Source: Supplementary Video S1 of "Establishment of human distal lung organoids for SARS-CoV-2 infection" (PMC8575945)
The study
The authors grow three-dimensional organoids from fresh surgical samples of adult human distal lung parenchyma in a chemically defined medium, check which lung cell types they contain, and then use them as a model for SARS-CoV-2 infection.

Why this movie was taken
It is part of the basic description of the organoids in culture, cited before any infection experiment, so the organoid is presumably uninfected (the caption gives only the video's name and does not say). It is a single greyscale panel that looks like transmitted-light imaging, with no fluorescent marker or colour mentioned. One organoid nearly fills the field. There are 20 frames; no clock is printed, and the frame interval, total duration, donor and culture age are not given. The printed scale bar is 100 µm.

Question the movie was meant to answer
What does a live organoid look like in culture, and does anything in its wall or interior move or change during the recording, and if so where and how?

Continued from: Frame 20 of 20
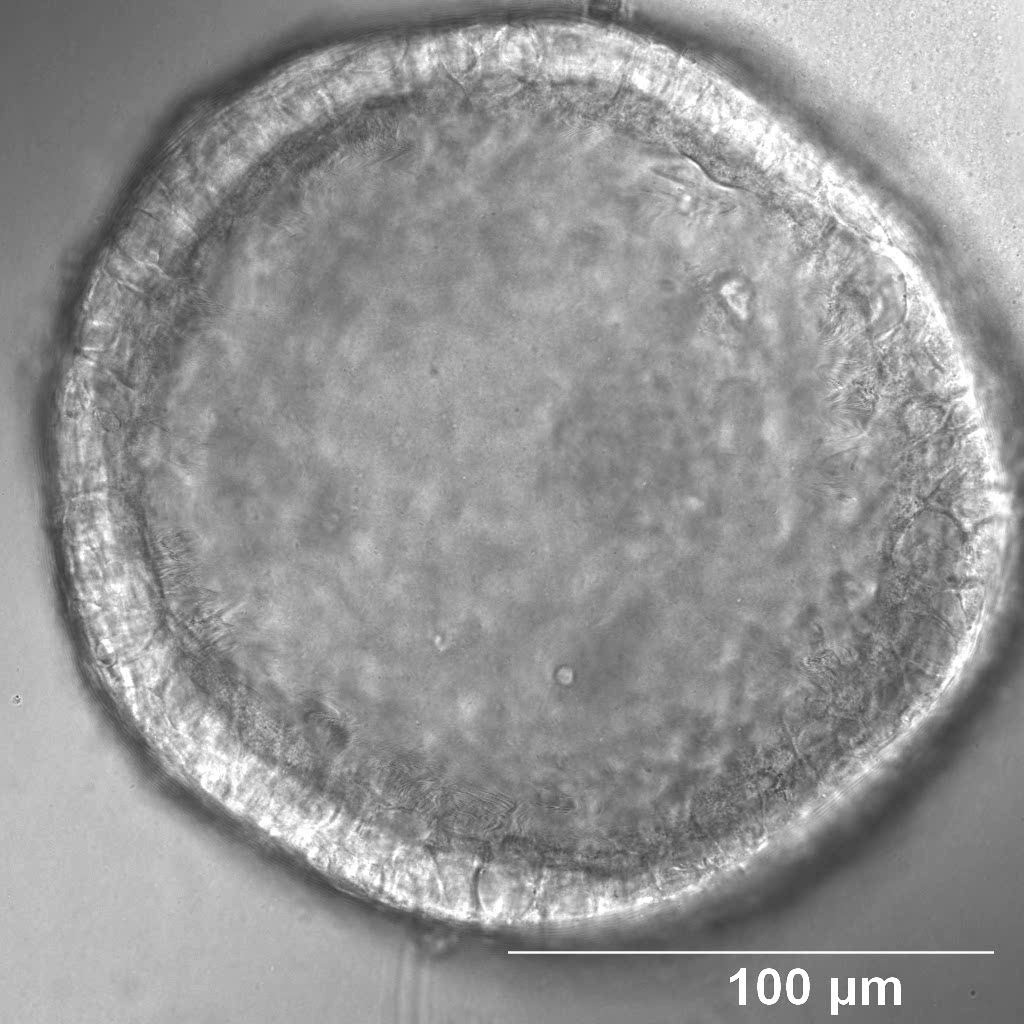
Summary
This organoid is a closed epithelial sphere with its apical surface facing a fluid-filled lumen. The hair-like tufts on the inner edge are most likely motile cilia, giving it an airway-like character. The cells' lateral borders stay in place to about 0.2 µm from frame 1 to frame 20, so the wall neither contracts nor rearranges at this time scale, while tufts at fixed sites change pose. One tuft on the flank facing the refractile body is fanned at frames 1–4, 9–10 and 16 and gathered to one side or blurred at frames 7, 12–13 and 17–20, as expected if dynein repeatedly bends cilia anchored in still cells. The fluid probably circulates: particles seem to cross the lumen along nearly the same route in frames 11–13 and 17–20, in steps of roughly 13–32 µm. The 7 µm refractile body, probably mucus or shed cell material on a tether, changes shape in place through frame 15, shifts 4–5 µm into the lumen by frame 16, then nearly stops by frame 17. A blurred mottled patch about 40 µm across creeps about 1.5 µm over the movie, most in frames 10–19, and may be a larger mass of luminal material. No clock is given, so rates and total duration are unknown.

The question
The movie answers this partly. It clearly shows a live organoid with a continuous, stable wall around an open lumen (all frames), and it shows where change occurs: at the ciliated apical surface and in the lumen. Tuft poses change between all frames, and consecutive frames are hardly more alike than distant ones, so the frames are too sparse to follow strokes. Tethered material shifts at frame 16, and particles appear to travel in frames 11–13 and 17–20. How it moves is less clear. Beating is the best explanation, but frequency, direction and waves between cells remain unknown. Cilia-driven flow is inferred: particle identity between frames is uncertain, and the fine specks give no proof, because specks in the liquid outside the organoid also change places.

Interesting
1. Tissue from distal lung has formed a tall, ciliated wall with its apical side inside. This could mean growth from bronchiolar progenitors, and virus added outside might not reach the ciliated surface; other groups broke organoids open or turned them apical-out for this reason (reviewed in PMC8074347). I am fairly sure of the polarity, less of the origin. Staining for acetylated tubulin, FOXJ1, SCGB1A1, SFTPC and ZO-1, and comparing luminal injection with outside exposure, would test this.

2. The refractile body shifts and then nearly stops, as a compliant mucus strand would, while the mottled patch beside it creeps on. They may be parts of one mucus mass that cilia turn slowly. Confidence is low to moderate, because no strand is visible and depth changes could contribute. MUC5AC and MUC5B staining, or a mucolytic such as DTT while imaging, would test it.

3. Cilia within a tuft lie parallel, neighbouring groups can point different ways, and particles repeat a route with unequal steps, suggesting local coordination and a lasting stream that varies across the lumen. Confidence is moderate for coordination, low to moderate for the stream. High-speed imaging with injected beads, with and without a dynein inhibitor, would measure both.

